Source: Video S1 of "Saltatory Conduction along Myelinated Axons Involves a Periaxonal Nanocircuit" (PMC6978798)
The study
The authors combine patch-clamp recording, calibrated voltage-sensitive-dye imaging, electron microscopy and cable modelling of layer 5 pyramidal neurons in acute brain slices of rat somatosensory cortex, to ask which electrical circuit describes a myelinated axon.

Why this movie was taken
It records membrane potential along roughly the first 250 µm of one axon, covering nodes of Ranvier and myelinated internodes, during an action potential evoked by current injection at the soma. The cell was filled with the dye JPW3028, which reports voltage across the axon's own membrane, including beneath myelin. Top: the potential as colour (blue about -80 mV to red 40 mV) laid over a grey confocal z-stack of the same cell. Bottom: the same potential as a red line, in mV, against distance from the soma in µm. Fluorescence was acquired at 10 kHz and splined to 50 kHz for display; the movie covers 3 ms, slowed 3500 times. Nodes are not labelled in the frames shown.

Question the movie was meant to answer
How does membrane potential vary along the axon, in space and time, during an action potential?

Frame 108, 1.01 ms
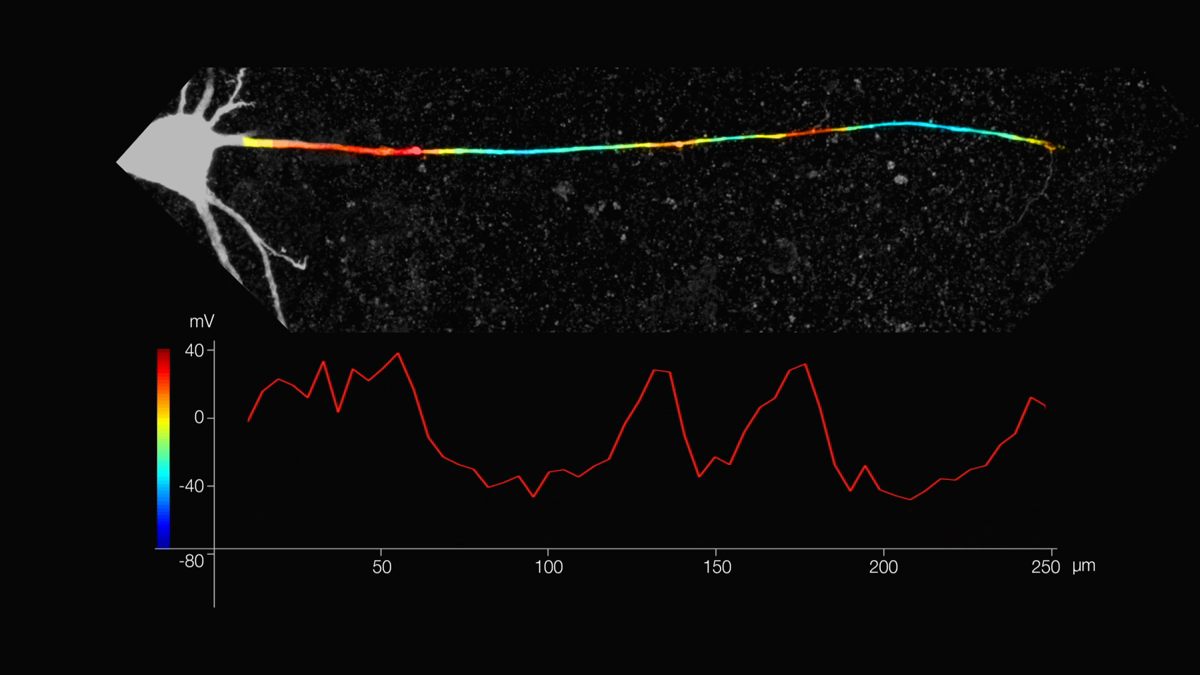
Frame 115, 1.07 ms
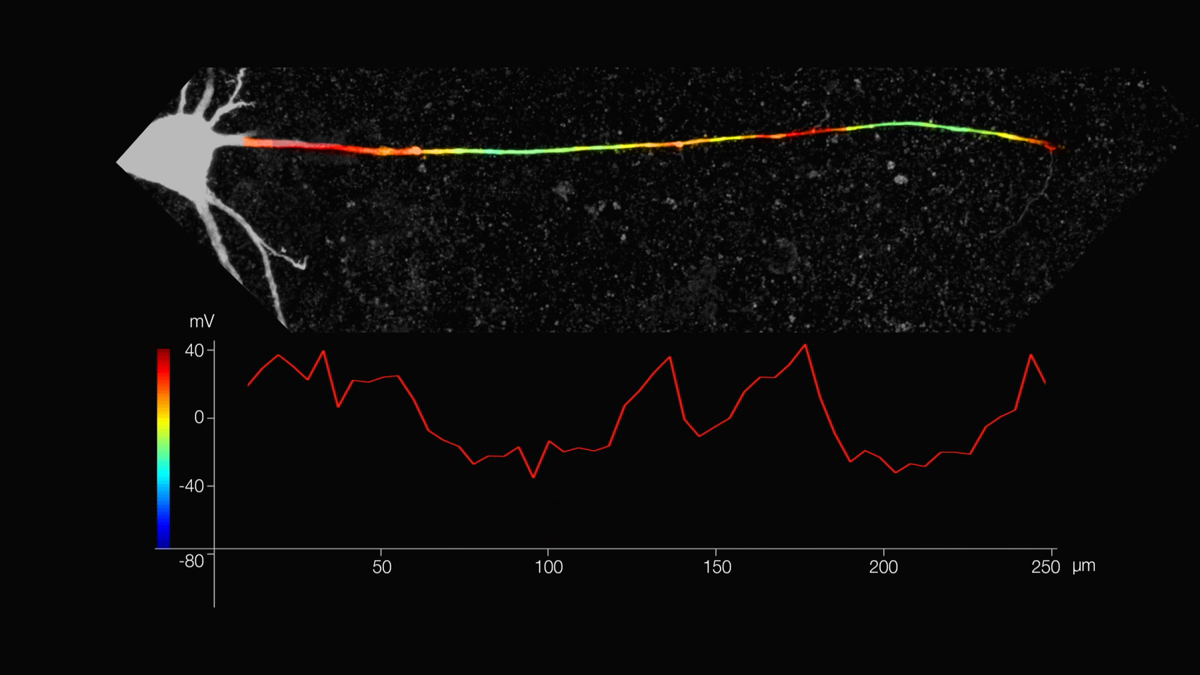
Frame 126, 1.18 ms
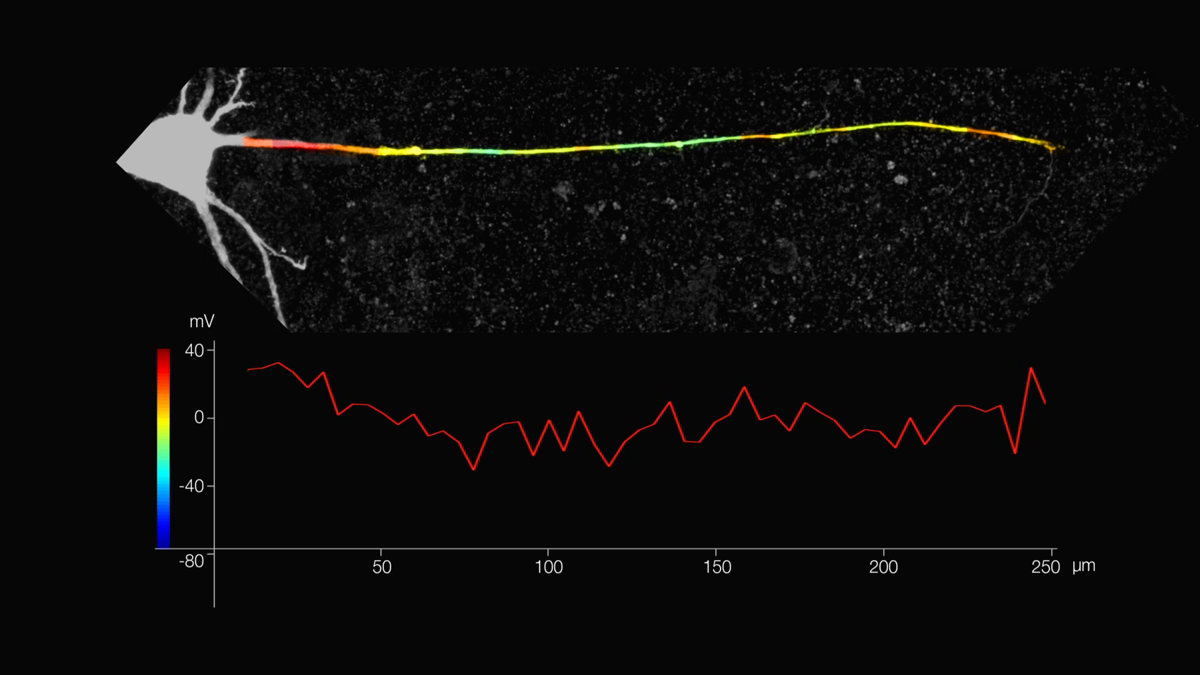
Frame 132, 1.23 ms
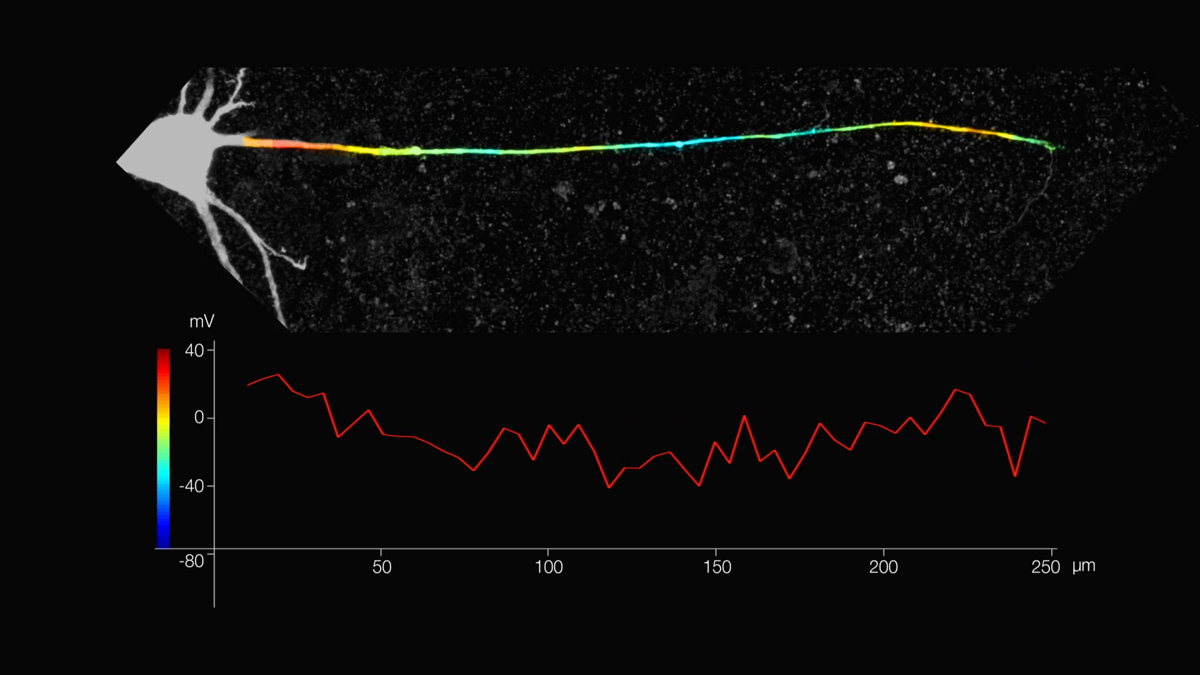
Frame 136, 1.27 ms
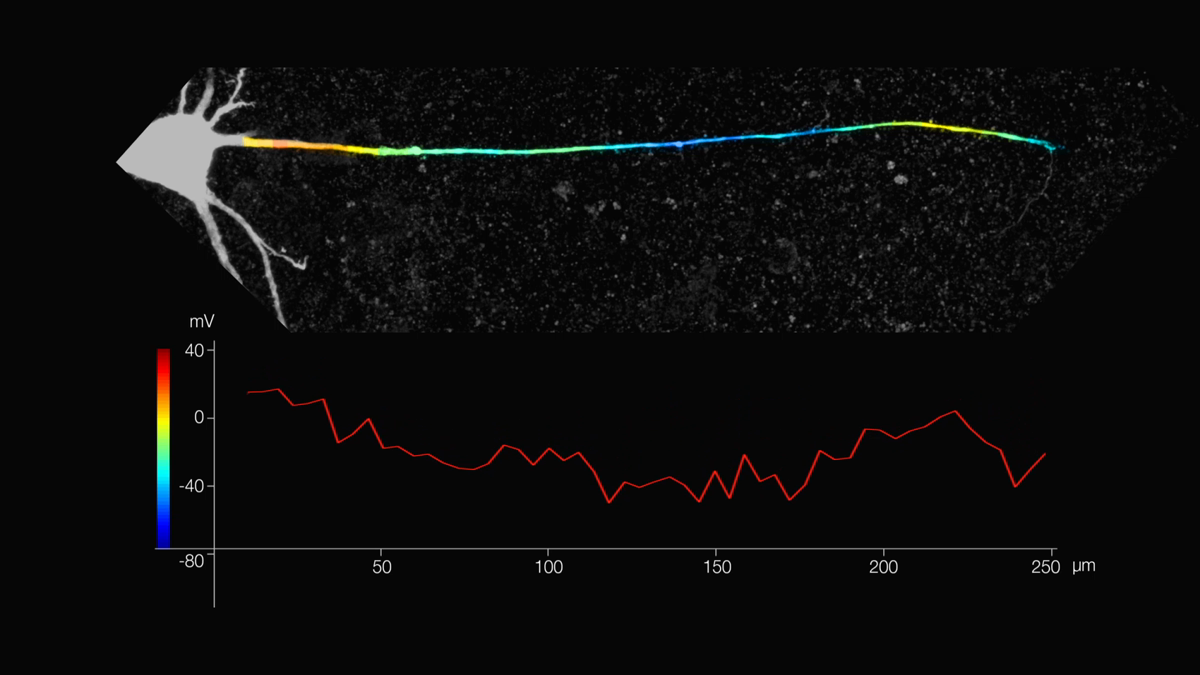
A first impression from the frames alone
Internodal axolemma spikes late, and the nodal pattern briefly inverts. Seen: at 1.01 ms the probable nodes are near +30 mV while the internodes sit at about -30 to -47 mV. By about 1.18 ms most of the myelinated axon is close to one potential, near -30 to +10 mV. By 1.23-1.39 ms the longer internodes are more depolarised than their nodes, by some 35 mV in the distal one. Established: a single cable with tight, non-conducting myelin predicts a nearly continuous core potential, and so no large axolemmal dips between nodes. Inference: the periaxonal space conducts, first sharing the core's voltage and then letting the internodal axolemma charge and discharge late. The opposite movement of node and internode cannot come from scattered nodal light. This is probably the central result of the recording.

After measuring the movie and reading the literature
Myelin-covered axon membrane fires late, stays depolarized
In one of three myelin-covered stretches of a single recorded axon, the membrane under the myelin rose and fell later than the bare gaps at its two ends, so that for about a quarter of a millisecond the voltage pattern there was reversed, as expected if a thin fluid layer under the myelin carries current.

What could not be tested comes first. This is one axon in one recording. No other movie holds data, none shows a demyelinated axon, and the voltage beneath the myelin is not recorded. The cause is therefore inferred.

When the spike runs down this axon the bare nodes fire first and the membrane under myelin follows. I digitised the curve from every frame. At 1.01 ms two nodes stand at +24 and +28 mV while all three internodes lie at -24 to -39 mV. By 1.18 ms the myelinated stretch before the last node is nearly level. These parts of the reader's account are right.

The inversion holds in one of three internodes. The distal one peaks at 1.24 ms, after both its nodes, and falls to half at 1.39 ms against 1.23 and 1.27 ms. It stands up to 38 mV above the value expected between its nodes, where quiet scatter is 5 mV. Three consecutive camera-rate samples exceed 3 SD whichever sampling phase is taken. The proximal internode exceeds its downstream node but never the initial segment, so slow repolarisation there can explain much of it. The short middle internode rises late but does not invert.

Scattered light cannot reverse the order, and calibration cannot change decay time. With the measured nodal voltages as drive, a passive single-cable internode differed from its nodes by at most 2 mV; a double cable gave a late excess of 16-43 mV. The authors' simulations of two cells also invert, though one internode does so by only about 1 mV. A conducting layer under the myelin is the best explanation for the distal internode.

Some results go against a simple fit. Published parameters predict +27 to +33 mV in the short internode, where +7 is seen. They also make the distal internode decay later than observed. A leakier submyelin path, or a thin axon with some nodal light mixed in, comes close for the distal internode, but no setting tried removes the inversion from the short one.

The paper already holds this. Figure 6C marks the same three nodes, and Figure 6D plots Internode 3 crossing and outlasting Node 3, while Internode 2 hardly separates from Node 2. The text quantifies the rising lag in 12 nodes from 7 axons; the Figure 4B legend and Discussion describe the reversed transmyelin potential. Hamada 2017 reports loss of saltation after demyelination. Only the measurement of the falling phase is added here. The next check is falling-phase lag against internode length in the 20 kHz recordings.

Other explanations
1. Scattered or blurred nodal light as the cause (under 3% for the distal inversion). It pulls the internode toward its nodes: 30% node light lowers the cell #6 modelled excess from 34 to 24 mV. It may reduce the short internode's inversion, but 30% still leaves +23 mV against +7 seen, so that misfit is not explained.
2. Slowly repolarising soma/AIS, by axial spread or stray light (about 70% as a main cause of the proximal late excess). The proximal internode never exceeds the AIS. It cannot make the isolated distal hump.
3. Noise or spline ringing (under 3%). About 8 baseline SD; 3 samples above 3 SD in 5 of 5 phases. A single recording cannot exclude a one-off error; the trial average is unavailable.
4. Per-site calibration error (under 3%). Changes amplitude, not decay time.
5. Single cable with tight myelin (under 2%). At most 2 mV predicted.
6. Active internodal channels shaping the decay (about 15% as a contributor). Not needed: a thin axon with published cell #6 parameters plus 30% node light gives peak 71 mV, half-decay 1.40 ms, excess +28, near the data (77, 1.39, +38); a leakier submyelin path fits as well without blur (0.7-1.2 µm: peak 77-83, half-decay 1.40-1.44, excess +41 to +43). A tenfold axolemmal leak barely matters.

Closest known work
Nearest: PMC6978798 (source; opened). Same cell, same traces, same double-cable explanation; Fig. 6D and the model videos show the reversal. Left as new: only its measurement (38 mV, 0.3 ms, 1 of 3 internodes).

PMC5326753 (Hamada 2017; opened, passages only). Same dye, layer 5 axons, mouse: nodes precede the preceding internode in all control axons (n = 5 cells); cuprizone-demyelinated axons conduct continuously. That is the control asked for, for the rising phase. The passages read do not describe a falling-phase inversion.

PMC12440785 (2025; opened, passages only). Cites the source for about 50 mV internodal depolarization and argues that internodes lack Na channels.

Barrett and Barrett 1982, Blight and Someya 1985 and Popovic 2011 are cited by the source; not opened.

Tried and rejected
Proximal internode as a second inverted site: rejected, never exceeds the AIS. Short internode as a third: inside baseline excursions. Tenfold axolemmal leak to explain the quick decay: little effect. My earlier hint that the quick decay needs an altered submyelin path: weakened, since blur plus a thin axon nearly suffices. Absolute times in the model movies: time base not verified, voltages only. A search for Popovic 2011 did not return it.

